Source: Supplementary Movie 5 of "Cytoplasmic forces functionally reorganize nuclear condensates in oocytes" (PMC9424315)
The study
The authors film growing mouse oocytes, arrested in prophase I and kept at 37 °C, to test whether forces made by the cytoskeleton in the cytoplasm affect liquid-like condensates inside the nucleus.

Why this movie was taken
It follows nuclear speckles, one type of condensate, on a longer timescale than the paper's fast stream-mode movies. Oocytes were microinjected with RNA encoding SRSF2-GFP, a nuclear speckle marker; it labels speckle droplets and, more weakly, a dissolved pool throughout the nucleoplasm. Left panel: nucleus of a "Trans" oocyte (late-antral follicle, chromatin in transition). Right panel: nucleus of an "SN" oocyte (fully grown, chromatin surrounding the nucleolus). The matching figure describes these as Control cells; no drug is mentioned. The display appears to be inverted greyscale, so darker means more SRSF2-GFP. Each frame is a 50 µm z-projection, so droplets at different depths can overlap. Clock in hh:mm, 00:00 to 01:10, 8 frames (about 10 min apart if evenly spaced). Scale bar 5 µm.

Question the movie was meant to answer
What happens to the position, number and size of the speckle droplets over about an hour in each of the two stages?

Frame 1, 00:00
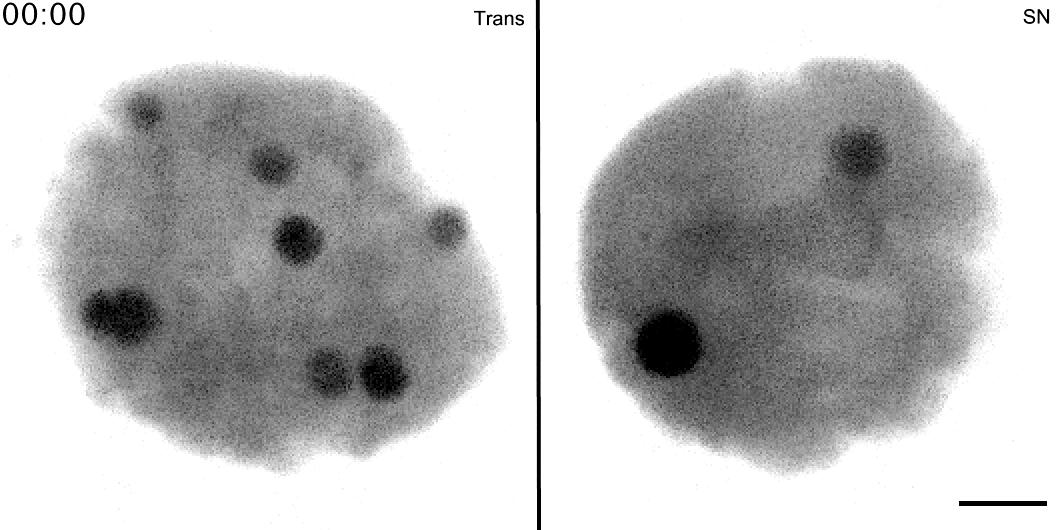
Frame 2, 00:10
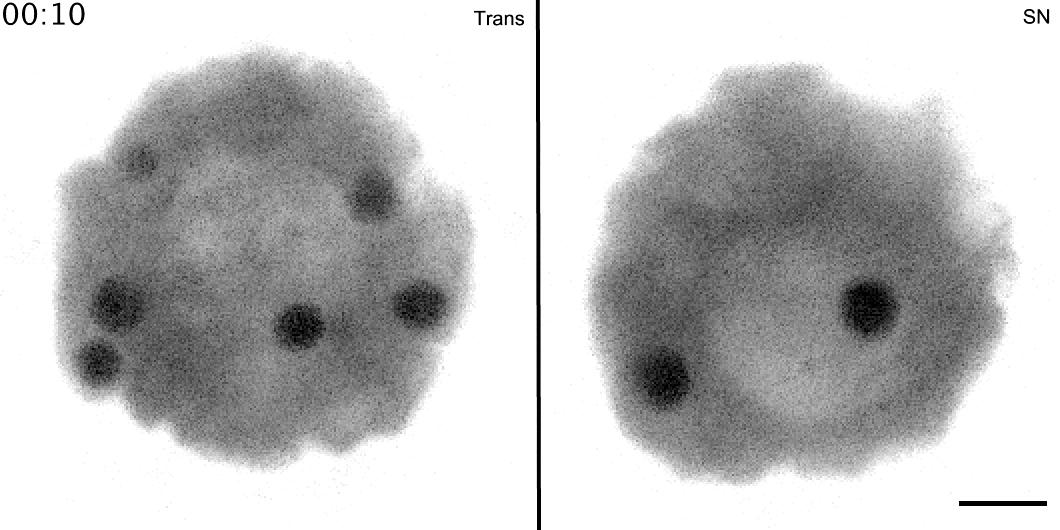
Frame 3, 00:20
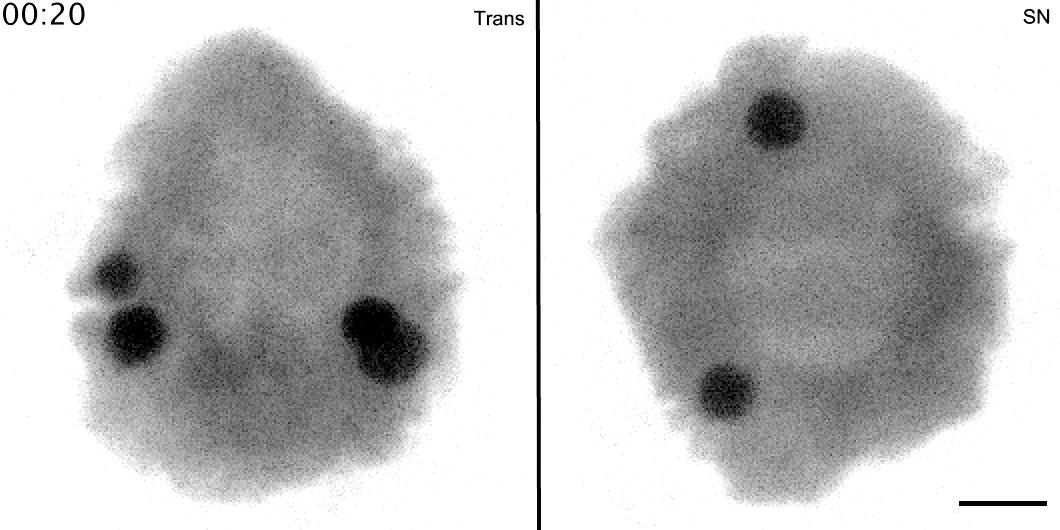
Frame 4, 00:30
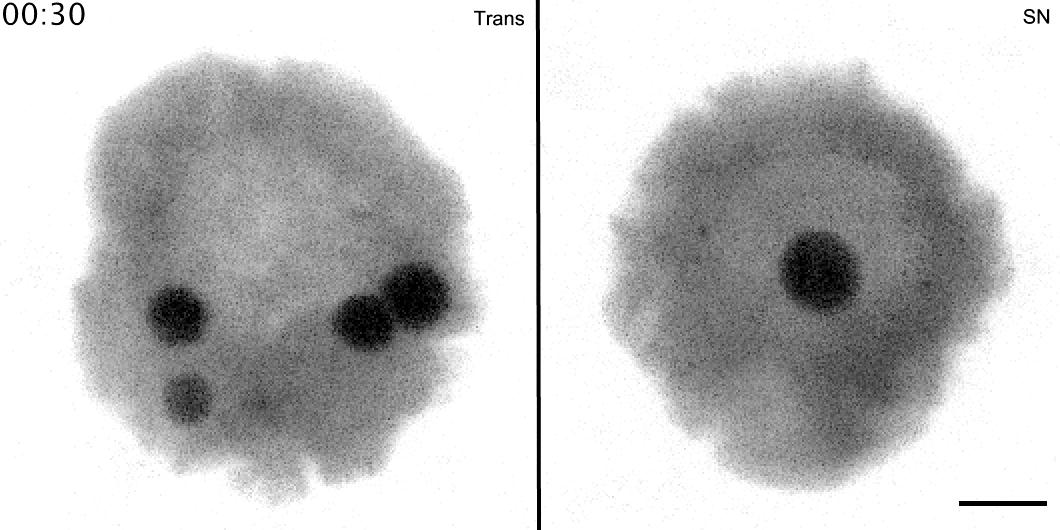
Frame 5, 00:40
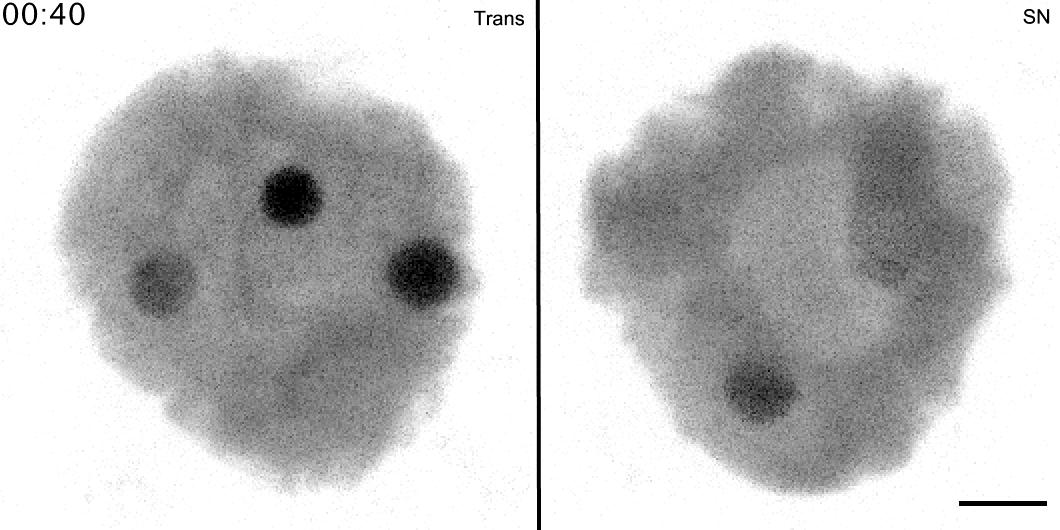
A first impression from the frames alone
The Trans nucleus coarsens to an SN-like droplet count within about an hour, which looks too fast to be its steady state. Seen: about eight droplets (seven bodies) at 00:00 become six, four, three and two by 01:10, ending at the count the SN nucleus had at 00:00. Summed volume estimated from diameters shows no steady fall. Established: oocyte growth and the chromatin transition take far longer than an hour, and passive coalescence only lowers the droplet number. Inference: if this rate were normal, a Trans oocyte could not keep seven or eight droplets for long. Either new droplets keep nucleating from the dissolved pool, or coarsening was recently switched on by a drop in transcription, by isolation and culture, by SRSF2-GFP dose, or by imaging. The eight-to-six step is insecure because of depth overlap, but six to two still holds.

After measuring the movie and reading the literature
Nuclear speckles merge from eight to two
In one late-stage growing mouse oocyte, eight liquid droplets in the nucleus merge into two within 70 minutes, as the paper itself shows; at a constant pace this could not have been going on for the hours since the cell left the ovary, but why is untested.

What could not be tested comes first. There is no 3D stack, no second Control Trans nucleus in the three other movies opened, and no unexpressed or low-light time course. The cause of the speed, and whether Trans oocytes in general behave so, stay open.

The observation holds in this one nucleus. The speckle count runs 8, 6, 4, 4, 3, 3, 3, 2 over 70 min. Droplets grow from 2.1-2.9 to 3.0-3.8 µm, and summed volume stays at 55-66 µm³ for the first hour while the number falls from eight to three. That favours merging over hiding or dissolution. The last value falls to 44 µm³; the single SN droplet scatters as widely (21-37), so the final step is not tested by volume.

It is also in the paper. Supplementary Fig. 6a shows this same cell and prints '8 droplets' and '2 droplets'. Fig. 2i shows a second Trans cell going from eight to three in 30 min, and a third goes from two to one. All three were picked to illustrate merging.

The first reader's inference is partly right. The paper treats Trans as a passage, so nobody claims that eight droplets are a steady state. Nor does the speed in this hour require a special trigger: droplet movement predicts very roughly 0.3-0.6 mergers per pair per hour, against 0.69 (95% 0.27-1.45) observed. Nuclear rotation was not removed from that estimate.

What remains is the history. At a constant rate, this nucleus would have had an NSN-like 24 droplets 0.11-0.62 h before filming, yet about three hours passed between collection and filming. The Fig. 2i cell gives the same conflict; the third Trans cell and the SN nucleus, with one merger each, do not. So 2 of 3 shown Trans cells support it. Slower merging earlier, replenishment, or selection of quick cells would each resolve it. No droplet is seen to appear, and fixed Trans nuclei vary widely around 4.6, so selection is the leading rival.

A second residual concerns the model, calibrated on NSN nuclei, which needs 15 ± 8 h from the NSN|Trans transition to four droplets. One simulated run merges at about 0.03 per pair per hour at low number, and its late droplets move far less than the filmed ones. I found no discussion of this gap in the passages read.

The deciding experiment: film every Trans oocyte in a batch for several hours, counted in 3D, at low SRSF2-GFP dose and light, beside unexpressing oocytes fixed at intervals after isolation. A fall in the fixed series would point to isolation; a stable fixed count beside falling live counts, to expression or light.

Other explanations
1. Droplets hidden in depth: against, flat volume to 60 min, growing diameters, and a 50 µm projection spanning the nucleus. Under 5% for the whole fall; may blur 8 to 6. No 3D stack was available, so the first reader's stated refuter could not be run.
2. Dissolution or ripening: against, flat volume to 60 min and no droplet followed while shrinking (10-min linking is uncertain). 5-10% as a contributor.
The next four concern only why the rate looks unsustainable, are not exclusive, and none was tested:
3. Selection of showcase cells: about 50% as the main reason. The legend says 'occasional' collision-coalescence; fixed Control Trans cells average 69/15 = 4.6 droplets and range up to about 18.
4. Recent speeding up by isolation, follicle-cell removal, SRSF2-GFP dose or light: about 25%.
5. Replenishment by nucleation or new SRSF2-GFP: about 15%. Against: the count never rises in 8 frames and no new droplet is seen; the paper leaves nucleation out of its model for simplicity.
6. Transcription drop: EU is lower in Trans than NSN, a stage difference in fixed cells, not a change within the hour; about 10%.

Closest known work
PMC9424315 (source; opened) is nearest: same cell, same 8 to 2. Left as new: only the rate comparison and the backward-extrapolation argument.
PMC11982682 (opened, keyword passages): SC35 speckles go from scattered in mouse NSN to aggregated in SN, fixed cells; no live merging in the passages read.
PMC10380668 (opened, keyword passages): review; NSN, pSN and SN are not discretely stable; speckles in a human oocyte filmed for 49 h are very dynamic; no merger rate.
PMC8613291 (abstract only): chromatin slows nucleolar coalescence in simulation.
PMC9221825 (abstract only): transcription or splicing inhibition alters speckle structure in cultured cells.

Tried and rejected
Unbounded disc fits diverged; replaced by bounded fits, where the first SN droplet still reads too large (4.6 µm, saturated) and was not used. LoG counting failed its positive control (4-8 'droplets' in the SN nucleus, which has 1-2), so its Movie 6 counts, including an NSN Control fall from 37 to 24, were not used. Intensity as mass was rejected (saturation, projection). Movie 4 was opened but not analysed (legend: stream-mode, NSN and SN only). Movie 7 counts are projected and may miss overlaps. A constant pairwise rate is an assumption: in the simulation it changes with time.

